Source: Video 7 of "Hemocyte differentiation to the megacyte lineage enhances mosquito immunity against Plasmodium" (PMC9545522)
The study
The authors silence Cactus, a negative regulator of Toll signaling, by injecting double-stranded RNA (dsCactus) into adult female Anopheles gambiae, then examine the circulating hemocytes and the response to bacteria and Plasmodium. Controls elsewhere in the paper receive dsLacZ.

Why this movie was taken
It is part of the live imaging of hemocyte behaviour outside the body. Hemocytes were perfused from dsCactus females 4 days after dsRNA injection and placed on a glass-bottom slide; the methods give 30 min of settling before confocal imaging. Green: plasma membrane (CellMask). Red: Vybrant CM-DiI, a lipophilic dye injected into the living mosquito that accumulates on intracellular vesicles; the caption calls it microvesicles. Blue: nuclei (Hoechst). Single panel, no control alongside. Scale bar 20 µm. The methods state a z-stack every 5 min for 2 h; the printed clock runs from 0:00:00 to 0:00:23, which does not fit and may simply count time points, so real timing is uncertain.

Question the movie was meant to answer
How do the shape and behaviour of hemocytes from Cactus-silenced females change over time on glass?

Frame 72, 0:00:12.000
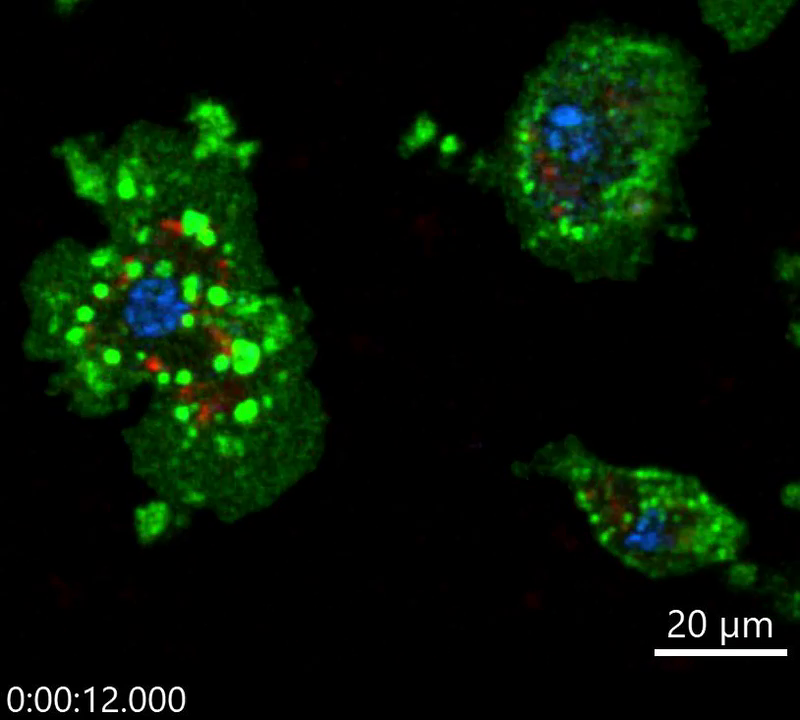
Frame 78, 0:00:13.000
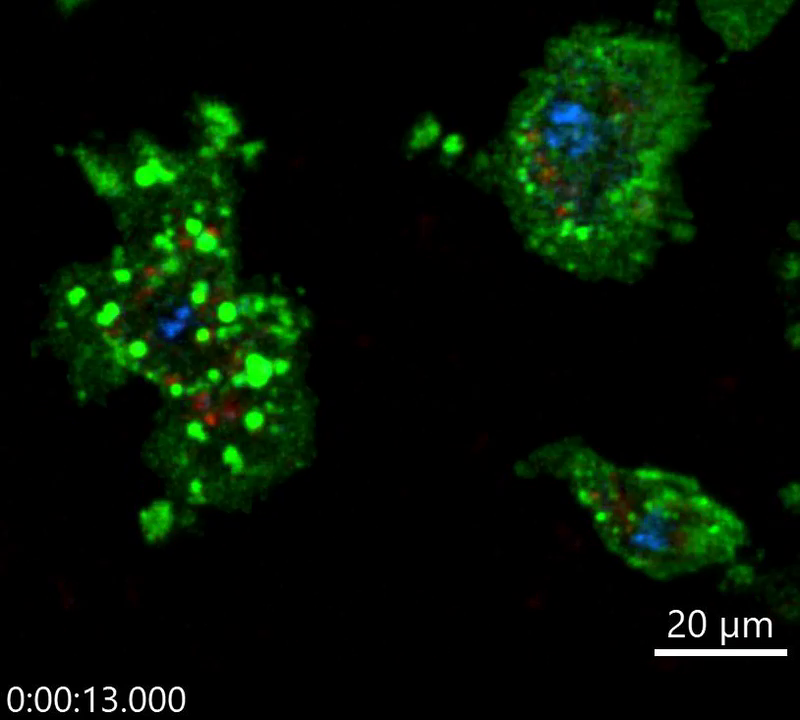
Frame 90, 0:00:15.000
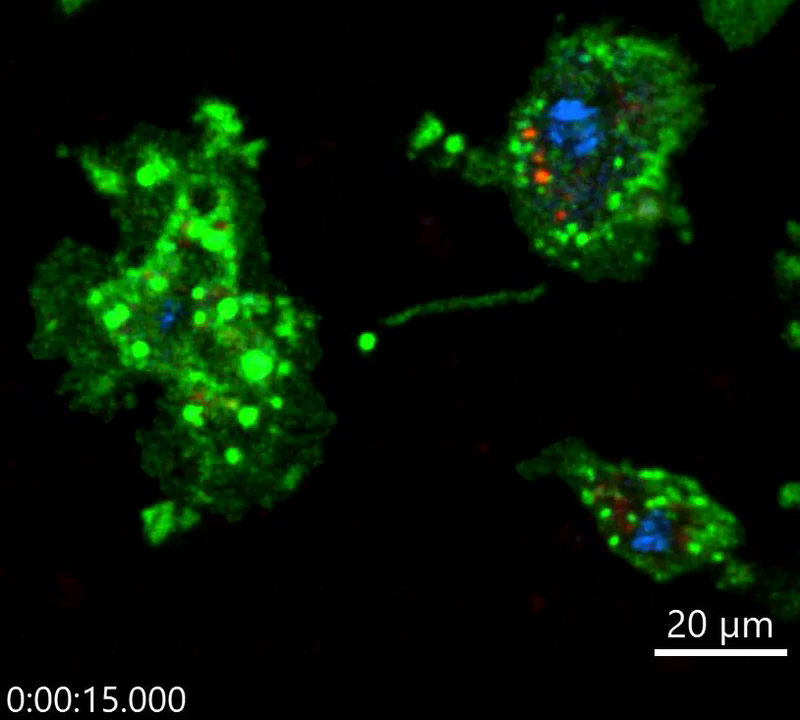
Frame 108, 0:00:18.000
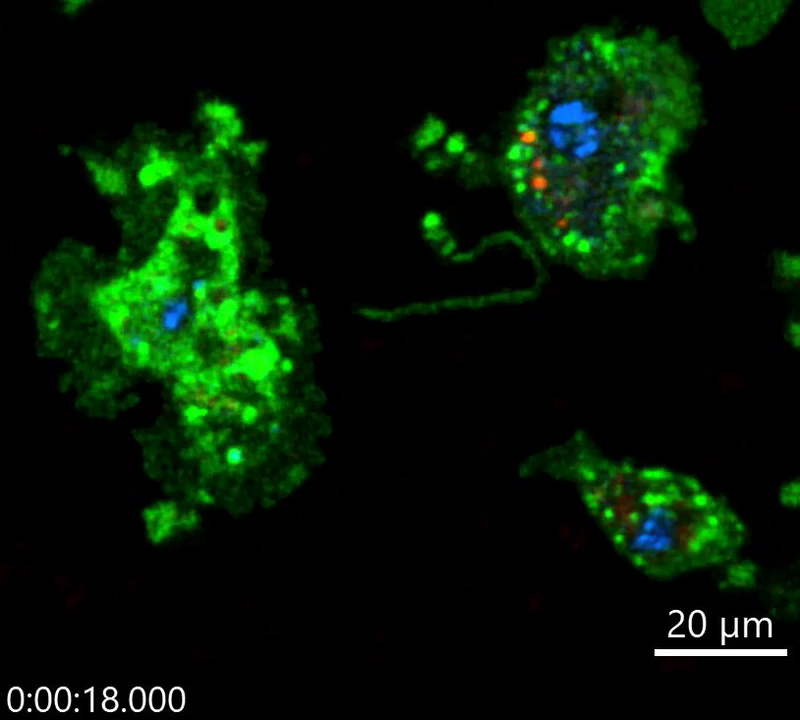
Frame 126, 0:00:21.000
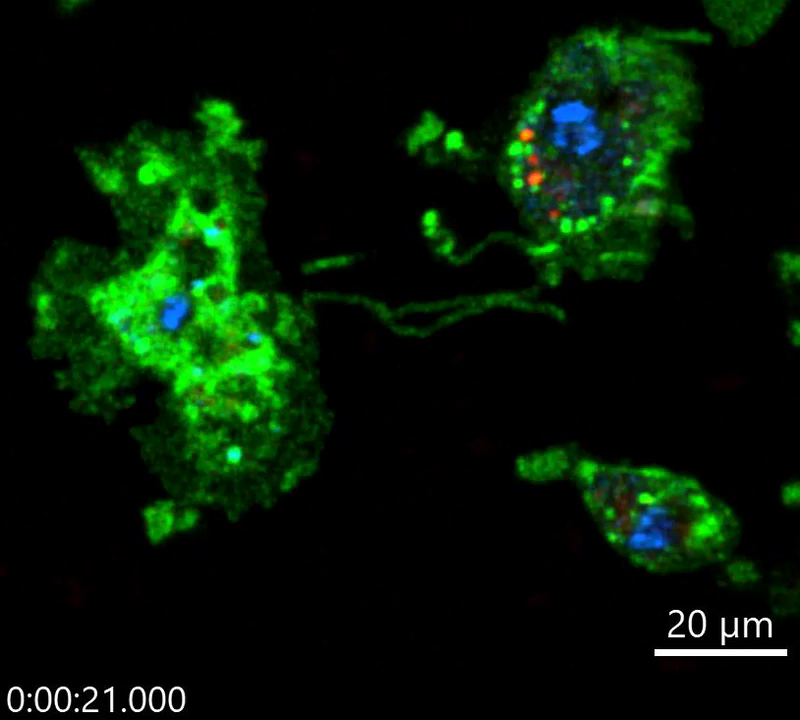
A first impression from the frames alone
One granulocyte abruptly changes state without detaching: its nucleus shrinks for good while its outline largely recovers. Seen: the nucleus is a disc about 10 µm wide at clock 12. It becomes a small patchy profile at clock 13, is almost absent at clock 14, and returns as a compact bright body that never regains its earlier area. CM-DiI dims at the same step. The footprint pulls in at clock 13 but is mostly regained by clock 14-15, and the other cells do not change in the same way. Known: loss of membrane integrity and nuclear condensation accompany several forms of cell death, and adherent cells can die while staying spread. Inference: the cell probably dies in place within one or two time points after finishing its spreading. A lasting change of cell height could mimic the small nucleus but explains the whole sequence less well. Death in a very widely spread dsCactus cell would matter if such cells are fragile or are programmed to lyse, but this is one cell with no control.

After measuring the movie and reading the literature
A spread mosquito blood cell dies in place
In one of three whole cells in the movie, a very large, spread mosquito blood cell abruptly shrinks its nucleus to about a third of its area, fills internally with membrane dye and stops moving while staying flat on the glass, which is most simply explained as death without detachment.

No viability dye, caspase reporter, z-stack or matched dsLacZ movie is available, so death is an inference, from 1 of the 3 whole cells in one movie.

That cell, about 1,900 µm² when spread, changes state once and does not return. There are 24 real time points, which fits one stack per 5 min for 2 h, so the change probably takes 5-10 min. Between clocks 12 and 14 the nucleus goes from 71 to 18 to about 1 µm², then stays a compact body of 18-25 µm² from clock 16. CM-DiI puncta fade over the same steps, and the footprint loses about 19% before regaining most of it. Neighbouring nuclei hold their size, so focus, drift or bleaching of the whole field is excluded.

Two measurements favour death over a change of height. The membrane dye floods the core about fourfold, while the cores of both neighbours stay nearly level. And the internal pattern locks: the ratio of texture correlation at five steps to that at one step, which brightness cannot inflate, goes from 0.25 to 0.92, and from 0.32 to 0.95 in the thin lower lamella. The outline that returns is dimmer and overlaps the old one by 0.92, which suggests an adherent ghost.

Some measurements do not help. Margin jitter does not fall, vesicle steps overlap those of the living upper cell, the left lamella changes little, and the lower neighbour also slows, to 0.78. Late Hoechst-bright vesicles are not bleed-through, but the upper cell gains a few small blue objects too. A brief lift out of a thin section probably adds to the absence of the nucleus at clock 14.

I support the first reader at about 85% for death in place. The cause is untested: light, handling, over-spreading and Toll state are all open, and one cell cannot connect the event with Cactus silencing.

The paper does not describe it; Figures 2, 3, 4, 6 and 2-supplement 2 show no frame of it. The paper cites this video for filopodia reaching towards other megacytes. Here the threads first appear at clocks 14-15, after the collapse, so they run towards a cell that is probably dead. That caveat is the most useful product. The nearest opened paper films mosquito oenocytoids lysing after PGE2 while granulocytes survive; what is added is one time course in one dsCactus megacyte.

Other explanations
1. Live cell whose core lifted out of a thin section: about 8%. For: nucleus absent at 14 then back; nuclei invisible in early, domed cells. Against: smaller nucleus for 8 time points, core flooding only in this cell, frozen pattern in core and lower lamella. A brief lift probably adds to the clock-14 absence.
2. Live contraction with CellMask uptake: about 5%. For: vesicles were already CellMask-bright. Against: diffuse fill and lock.
3. Global focus, drift, splice or bleaching: under 2%; neighbours unchanged.
4. Extracellular-trap death, as a form of the death: under 5%; no Hoechst fibres seen, nucleus compact rather than diffuse.
5. Light-induced versus intrinsic death: not separable. Two neighbours under the same nominal exposure survive, which is weak evidence against light.

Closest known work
Nearest opened: PMC8415482. Live imaging of An. gambiae oenocytoids rupturing about 40 min after PGE2, granulocytes not lysing. Same: mosquito hemocyte lysis filmed ex vivo. Differs: cell type, trigger; ours is a spread granulocyte of megacyte size with no added trigger.
PMC9545522 (opened, source): same movie, event not described; cites Castillo 2017 (not opened, not found) for hemocyte apoptosis with microvesicle release at a nitrated midgut.
PMC8643984 (opened): Galleria hemocytes lyse or release DNA ex vivo, and it notes that granulocytes may lyse on foreign contact; moth, extracellular DNA, diffuse nuclei.
Seen only as search abstracts: PMC10657445 (membrane permeabilisation follows metabolic death), PMC11468280 (Hoechst imaging toxicity), PMC6889498 (cricket granulocytes make sticky nets and extracellular traps).
Left as new: the time course in one dsCactus megacyte, and that the video's threads appear after it. Not found in the searches made.

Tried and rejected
Splice or duplicates: regular repeats only. Threshold artefact in footprint: no. Freeze as a signal-to-noise effect of brighter green: no, the lag-5/lag-1 ratio still rises, also where green dimmed. Green rise shared by all cells: not in the cores. Blue spots as bleed-through: saturated green carries little blue earlier or in neighbours. Dropped as evidence of death: margin arrest and vesicle step size, which do not separate this cell from living ones. Video 3 texture correlation (0.33-0.57) is only a loose comparison because imaging differs.

